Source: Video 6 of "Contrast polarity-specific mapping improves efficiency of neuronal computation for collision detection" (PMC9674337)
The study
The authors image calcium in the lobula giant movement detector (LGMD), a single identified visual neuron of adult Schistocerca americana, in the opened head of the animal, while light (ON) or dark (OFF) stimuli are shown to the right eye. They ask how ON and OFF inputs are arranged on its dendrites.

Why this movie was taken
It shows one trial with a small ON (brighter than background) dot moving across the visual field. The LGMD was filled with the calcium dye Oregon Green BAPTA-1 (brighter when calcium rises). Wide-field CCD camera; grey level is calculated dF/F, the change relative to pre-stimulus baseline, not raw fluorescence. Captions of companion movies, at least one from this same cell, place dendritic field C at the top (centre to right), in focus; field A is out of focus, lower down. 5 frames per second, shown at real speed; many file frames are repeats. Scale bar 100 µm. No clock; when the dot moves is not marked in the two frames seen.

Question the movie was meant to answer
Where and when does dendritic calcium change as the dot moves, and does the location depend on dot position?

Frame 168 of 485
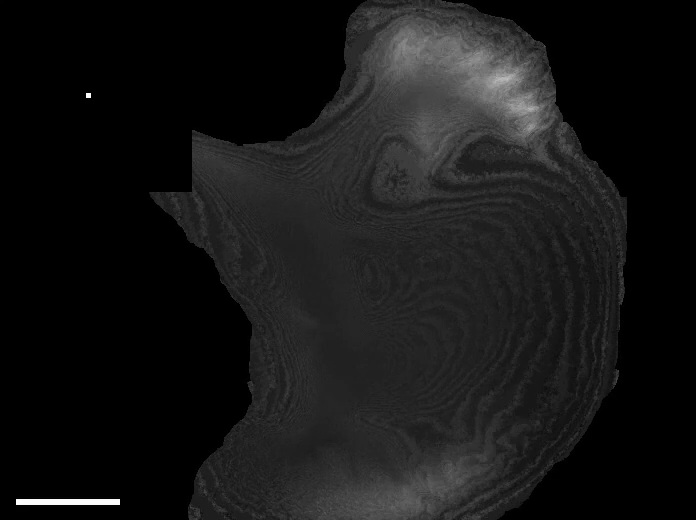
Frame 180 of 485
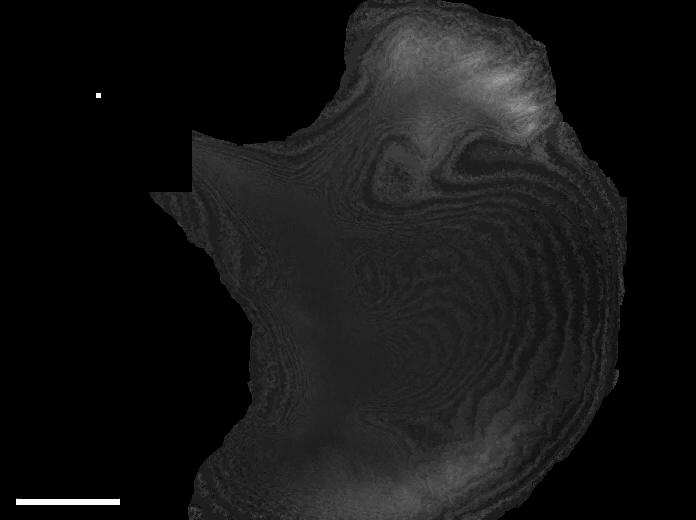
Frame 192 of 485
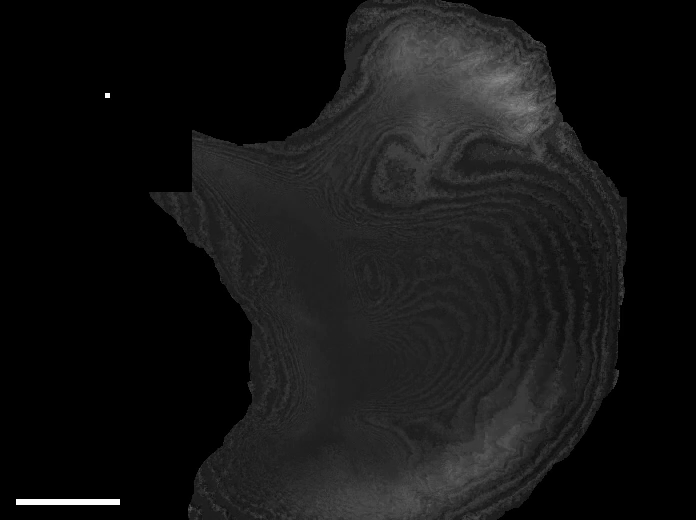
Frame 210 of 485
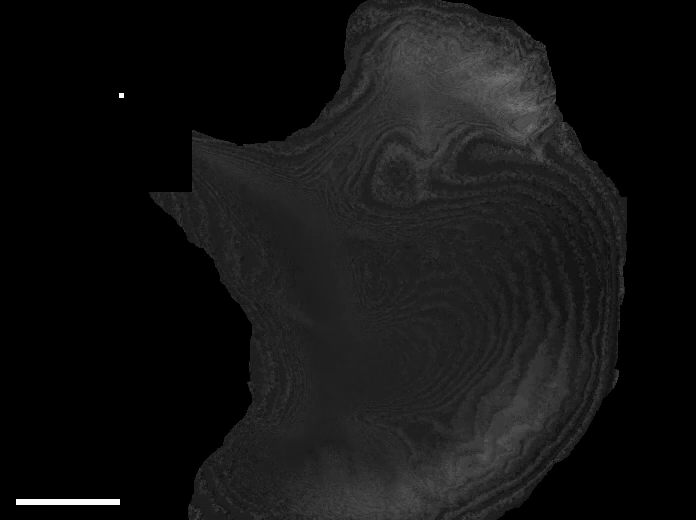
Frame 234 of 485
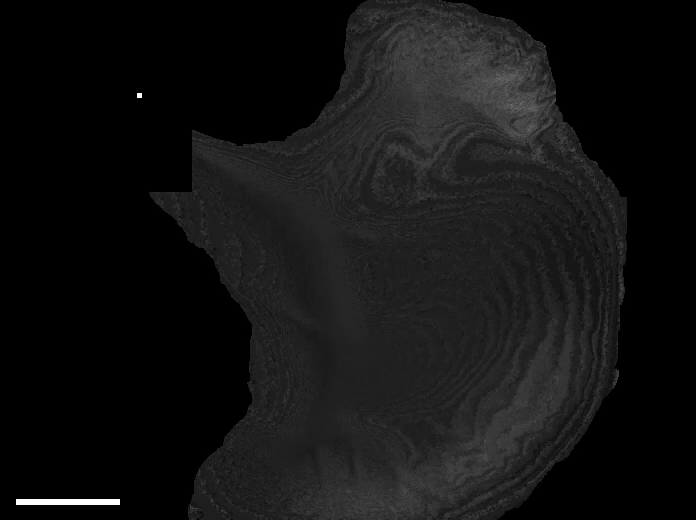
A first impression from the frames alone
Field C loses calcium in mid-path while field A still responds to the same dot. Seen: all field C sites peak when the marker has covered only about two fifths of its path, then fall together. Field A's raised zone keeps advancing until about frame 276. Marker position changes steadily, so the dot did not slow or stop. Inference: the two fields get ON input with different time courses or receptive areas. Adaptation of field C's inputs, inhibition building up in that field, or a receptive area limited to the first part of the path are all possible.

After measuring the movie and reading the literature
One dendrite fades before another's sweep ends
In one grasshopper neuron watching one small bright dot, one branch region brightens as a whole and begins to fade about a third of the way across, while a second region keeps lighting up bit by bit along its map of visual space; the paper already shows both behaviours, and why the first region fades early is untested.

What cannot be tested comes first: there is no mid-path start, reversal, inhibition block or repeat animal, so the cause of field C's early fade is open. Every dot movie is stated to be of one cell, and the full ON-dot contrast is seen in 1 of 2 ON movies.

The observation itself is right. Using one frame per group of repeats, field C peaks at frame 151, with the dot about 35% along its displayed path. All 6 strips peak within 0.4 s of each other. Field C is at 34% of peak by block 45 while the dot still moves. Field A's 15 sectors peak in order from block 24 to 44, about frame 265. Baseline noise is 0.3 grey against a 63-grey peak; nothing in field C is clipped. Filtering out smooth stray light leaves the field C result unchanged.

A mapped dendrite must light up piece by piece, so field A continuing is expected. The OFF dot gives the same sequence and also outlasts field C, so the split is not specific to ON. Against a clean repeat, Movie 7 shows the early field C peak but its field A sectors peak with field C, mixed with stray light. Field A is also out of focus and cut by the image edge, which makes its sum look late.

An unmapped field falling during motion does need a cause. Corrected for indicator decay, measured after a loom in Movie 3, input is strong for about 2.5 s and then drops to roughly 0.1-0.3 of maximum; it does not stop, and a late hump argues against simple adaptation. The OFF dot drives field C about 1.2 s later than the ON dot. That speaks against one positional weighting shared by both polarities, but separate weightings, or a response threshold with the weaker OFF input, remain possible. I lean to adaptation at about 45%. ON input to field A is not shown either, since the dot's dark trailing edge could drive it.

The source paper plots field C's peak and fall under a moving ON square (Fig 4F) and field A's sequence (Fig 4E), and cites Videos 5 and 6 for the contrast. Figure 4 supplement 1 shows only branching. The nearest other paper opened, PMC5997271, studies small black squares. What remains is the same-trial overlay and the polarity-dependent timing in field C, from one cell. I score it low.

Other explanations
(a) ON input to field C weighted toward the early path, about 25%. For: A amplitude also falls along the path, 51 to 8 grey. Against: OFF C peaks later and OFF A is 55 grey again at a far sector, but ON and OFF weighting could differ. Untested: mid-path start.
(b) Inhibition building up in or upstream of C, about 20%. For: OFF inhibition to C is documented and the authors mention local inhibition for earlier ON-loom peaks. Against: calcium enters via nicotinic receptors and hyperpolarisation would raise driving force (PMC5997271). Untested: no drug trial on dots.
(c) Response to the dot's appearance followed only by indicator decay, about 10%. Against: inferred drive stays at 0.7-1.0 of maximum from about 0.5 to 2.5 s of motion.
(d) Focus, drift, clipping, stray light or ROI choice as the cause of the C decline, under 5%. Against: fine structure and movie-specific ROIs give the same result; Movie 7 raw data too, drift 0.35 px or less.
(e) Field A's response to the bright dot may come from its dark trailing edge; expected delay about one sample. A peaks 0-5 blocks later for ON than OFF, which is compatible but does not establish it. So ON input to A is not shown.

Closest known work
Nearest: PMC9674337 (source, opened). Same: field C peak and fall during ON motion (Fig 4F), field A sequence (Fig 4E), contrast cited to Videos 5 and 6. Left as new: only the same-trial overlay and the ON-earlier-than-OFF timing in field C. PMC5997271 (Zhu 2018, opened, passages): calcium imaging with small translating black squares, lateral and global inhibition upstream of the excitatory dendrites; passages read concern OFF stimuli, no ON dots. PMC5075876 (Rind 2016, opened, passages): lateral connections among inputs to the main fan; no field C calcium in passages read. PMC11592146 (opened, passages): a model with polarity-specific inhibition that suppresses translating stimuli; no recordings. PMC5947989 and PMC4886169 came up in searches, not opened. Peron 2009 and Wang 2018 known only as cited.

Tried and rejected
'Field C shuts off': rejected, drive of 0.06-0.29 and a late hump remain. 'ON-specific split': rejected, A also outlasts C with the OFF dot. 'Both fields decline together': not supported in Movies 5 and 6 (A sum lags C by 1.6-1.8 s, biased by edge truncation); in Movie 7 they do peak together, which counts against the claim unless stray light explains it. Stray light or a shared ROI as the cause of the ON/OFF timing in C: rejected by fine-structure and own-ROI tests. Clipping and drift: rejected. Same-cell check: field C maps correlate 0.68 between 5 and 6, but only 0.33 and 0.29 with 7, so Movie 7's identity rests on its caption. One sector script failed on an empty bin and was rerun.

